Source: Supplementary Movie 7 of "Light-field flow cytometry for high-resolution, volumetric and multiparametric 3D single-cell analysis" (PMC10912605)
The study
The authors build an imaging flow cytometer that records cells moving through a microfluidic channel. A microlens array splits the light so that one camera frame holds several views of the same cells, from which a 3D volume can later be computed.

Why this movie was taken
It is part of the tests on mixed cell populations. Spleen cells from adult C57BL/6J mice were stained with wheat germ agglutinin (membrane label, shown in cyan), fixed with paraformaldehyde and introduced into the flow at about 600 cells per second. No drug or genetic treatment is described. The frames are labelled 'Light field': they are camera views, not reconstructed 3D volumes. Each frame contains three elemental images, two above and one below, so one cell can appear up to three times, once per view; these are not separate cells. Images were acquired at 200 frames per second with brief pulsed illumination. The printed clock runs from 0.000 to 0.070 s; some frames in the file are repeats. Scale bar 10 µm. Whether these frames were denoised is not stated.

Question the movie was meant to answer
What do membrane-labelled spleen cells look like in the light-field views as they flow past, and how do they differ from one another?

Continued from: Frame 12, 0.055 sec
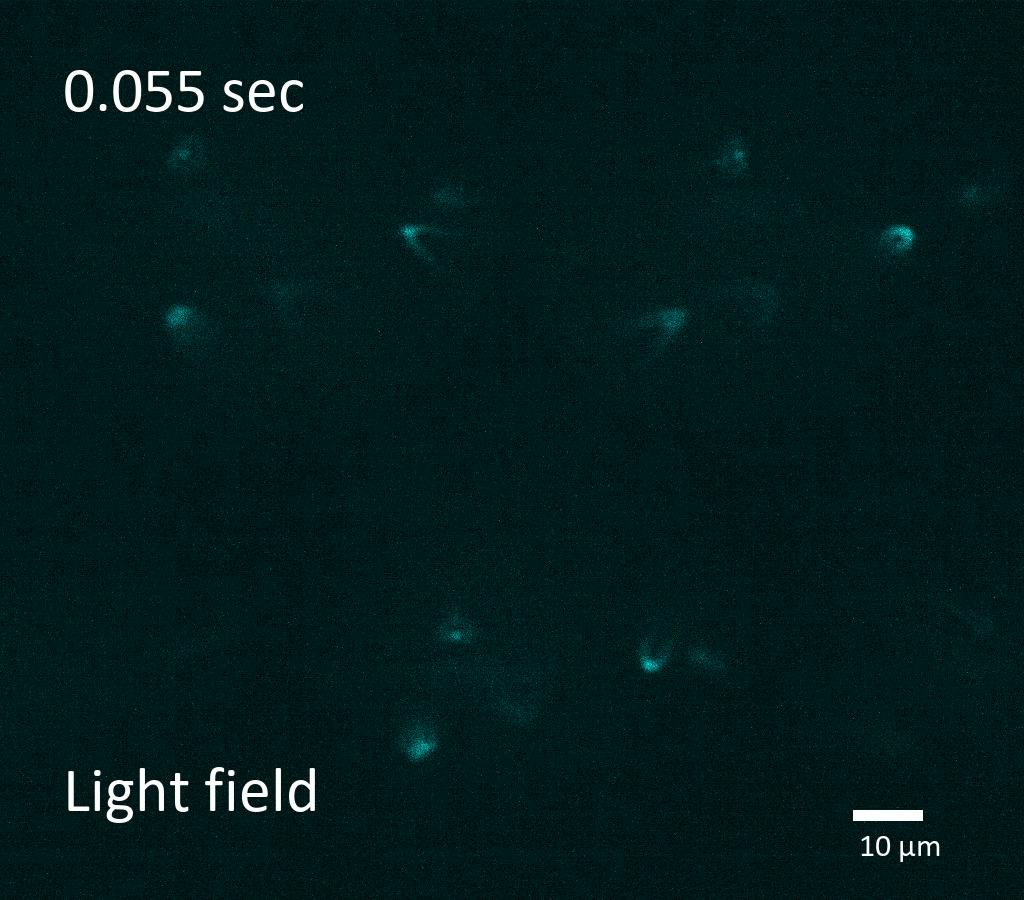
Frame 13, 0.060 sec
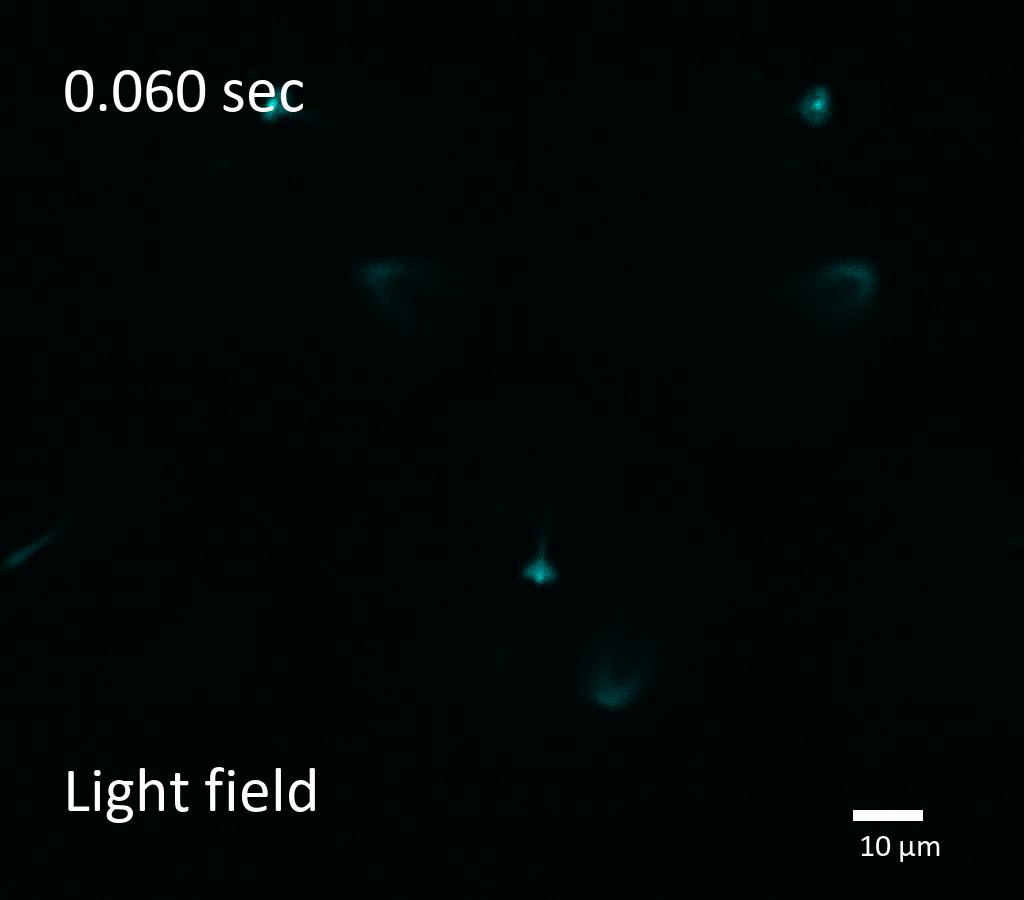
The flow has swept the crowded group away and delivered one strongly labelled cell, with fainter bodies at other depths. The bright cell is about 4 by 5 µm, so a small lymphocyte or a red-lineage cell both fit. In its clearest view, wheat germ agglutinin marks a dim outline around a concentrated core, while the lower view is kite-shaped with an upward tail. Its view spacing is as wide as that of the earlier cored cell, and beads in the study's own recording, at a similar spacing, show the same core, lobes and kite-shaped lower view. Depth blur is therefore the likeliest source of the pattern. A fold or glycoprotein patch, lectin taken up before fixation, or Golgi label in a leaky cell could also concentrate the signal, but this frame cannot show that.

One fainter body forms arcs about 8-9 µm wide that open inward, at the narrower view spacing linked to defocus. Its breadth is therefore weak evidence for a larger cell such as a macrophage. A very faint ring recurs in the views at a wider spacing, fitting another body defocused on the other side.

The darker background suggests display rescaling, so bodies as dim as the previous group's could be present but hidden.

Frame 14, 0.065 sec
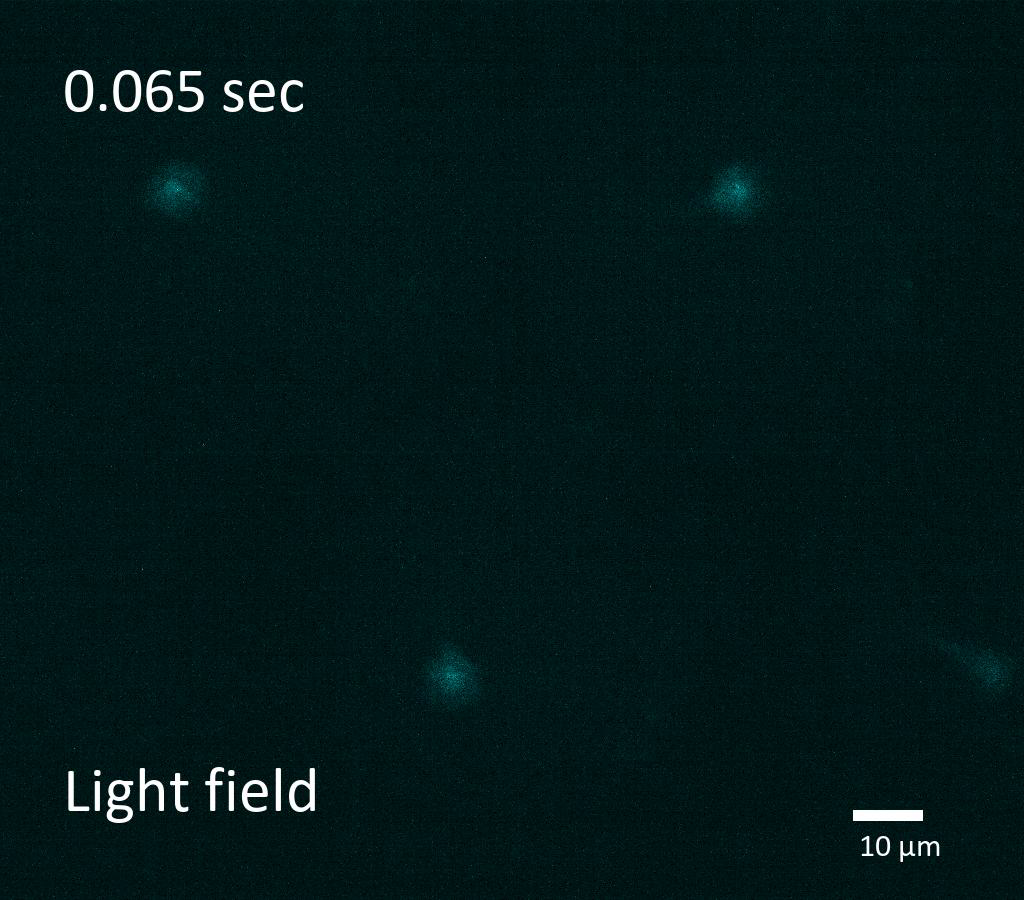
The flow has swept away the bright cell and its defocused companions and delivered a single, weakly labelled one. Wheat germ agglutinin signal peaks near its centre and fades over about 7-8 µm, similarly in all three views, with no cap, rim or sharp edge. Its view spacing is wider than that of either cored cell and approaches the spacings at which bodies turned into haloes, so it probably lies well away from best focus. Blur can fill in an ordinary surface coat and leave a bright centre, which makes the missing rim weak evidence about where the sugars are. A leaky cell with lectin bound to internal glycoproteins would also look brightest in the middle, but nothing here favours it.

The grainy, lifted background suggests a display boosted for weak light, so the cell probably sends little light to the camera. Sparse accessible sugars or defocus could explain that. Blur also makes the width an upper estimate: a small lymphocyte fits, but a somewhat larger leukocyte cannot be excluded. A barely detectable speck may mark another particle.

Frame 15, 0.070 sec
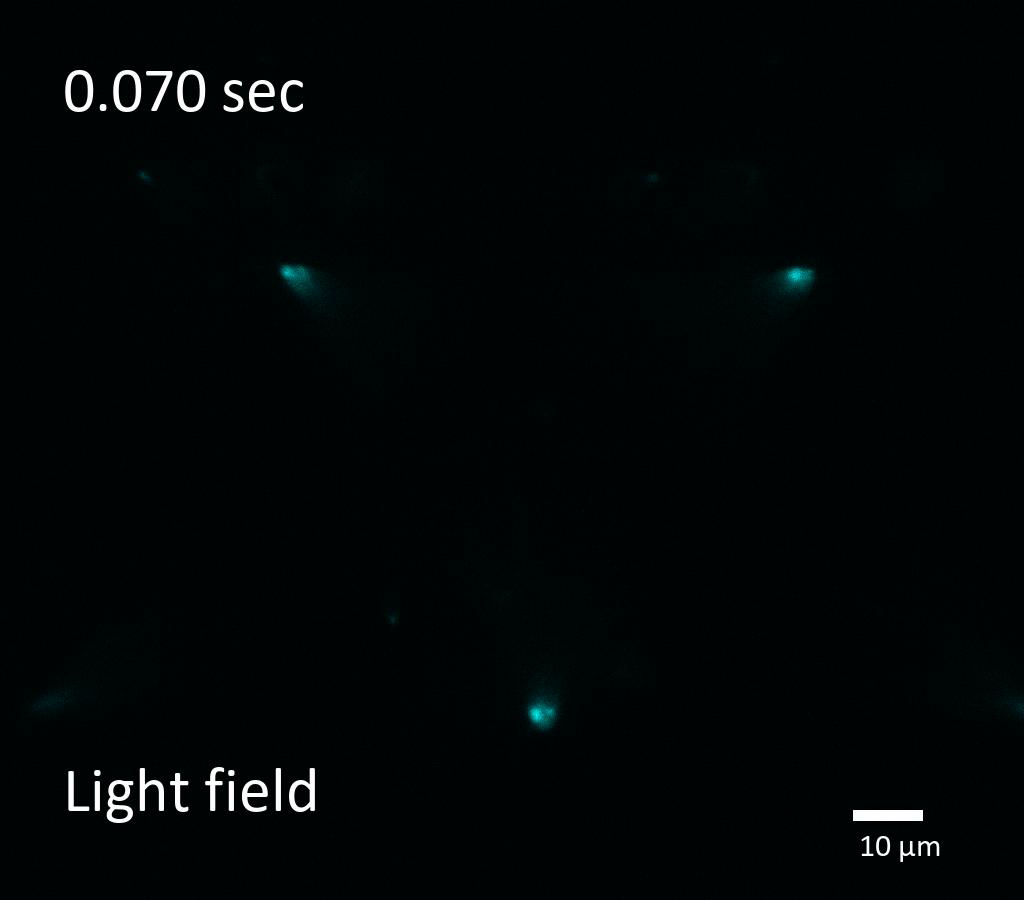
The flow has replaced the dim, diffuse cell with a compact, strongly labelled body about 4 µm across. Its wheat germ agglutinin signal forms two unequal patches about 2 µm apart, the brighter on the same side in all three views, so this asymmetry is probably real. In the lower view, both patches sit side by side within one rounded outline, whereas the optical tails there point another way. Lectin-clustered glycoproteins or membrane folds on one small cell would fit, as would a shrunken, dying cell or two platelets or fragments stuck together. It is small for a lymphocyte, but its type stays open.

A particle 1-2 µm across travels about 26 µm away. Its nearly identical view spacing places it at a similar depth, so defocus does not explain its faintness; debris or a platelet is plausible. Still fainter arcs and haloes at other spacings suggest further bodies out of focus. Edge smears now flank the lower view on both sides, again fitting extra copies.

Up to this moment, the particles differ in size and label pattern, but membrane sugars alone do not identify their types.

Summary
The spleen holds mostly small lymphocytes alongside larger leukocytes and red-lineage cells. Dispersed and fixed, these cells cannot respond, so the flow alone moves them. Wheat germ agglutinin reports accessible sialic acid and N-acetylglucosamine, chiefly on surface glycoproteins and glycolipids. Each pulse appears to sample different particles: the field twice emptied within 5 ms, so the sequence shows variety across a population rather than change in any cell. These notes cover the first 0.070 s of a recording that runs to 0.205 s.

Bright cells about 5-6 µm across pass at 0.000, 0.015 and 0.020 s, with an empty field at 0.005-0.010 s. A 2 µm particle follows at 0.025 s, a capped cell at 0.030 s, and an evenly labelled cell with small companions at 0.035 s. Two small bodies pass together at 0.040 s. After a gap at 0.045 s come an elongated body (0.050 s), at least five faint bodies (0.055 s), a bright-cored cell (0.060 s), a diffuse one (0.065 s) and a compact two-patched body (0.070 s).

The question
The movie answers this partly. Labelled spleen cells appear as small, mostly round bodies about 4-7 µm across, repeated in three views. Four label patterns are credible because the views agree or the body is near focus: patchy (0.015 s), rimmed with a polar cap (0.030 s), evenly filled (0.035 s) and two-patched (0.070 s). Smaller particles (0.025, 0.035, 0.040 s) and an elongated body (0.050 s) add variety. The cap is the firmest difference.

Much of the remaining variety follows depth. Bodies with narrow view spacing become arcs or V shapes; those with wider spacing gain a core with a lobed surround, then a halo with a central point. Beads in the study's own recording change in the same order. The cores at 0.020 and 0.060 s and the diffuse disc at 0.065 s are therefore poor evidence of cell structure, and display rescaling makes brightness unreliable between frames. Size and sugar label do not identify cell types, and about thirty bodies, most of them faint or defocused, cannot give their proportions.

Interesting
First, the cell at 0.030 s carries its label at one pole. I am fairly sure the cap is real, but not of its cause: an attached fragment, lectin-driven clustering, a former trailing end or Golgi label. The study's wide-field recording of spleen cells shows a rimmed cell with a small bright body at its edge, which makes attachment a serious candidate. CD41 would test for an attached platelet; fixing before staining should abolish lectin-driven caps; CD44 and a Golgi marker would test the others.

Second, bodies about 1-3 µm across recur (0.025, 0.035, 0.040, 0.070 s). Their small size is moderately certain where view spacing matches that of a well-focused cell. They could be platelets or fragments of dying cells. CD41 and a DNA dye, with annexin V applied before fixation, would help separate these.

Third, the elongated body at 0.050 s may be several cells bridged by the multivalent lectin. Its length is probably real, and irregular clumps also pass in the wide-field recording; the bridging is a guess. Nuclear staining would count cells, and clumps that become rarer with less lectin, or with fixation before staining, would support bridging.

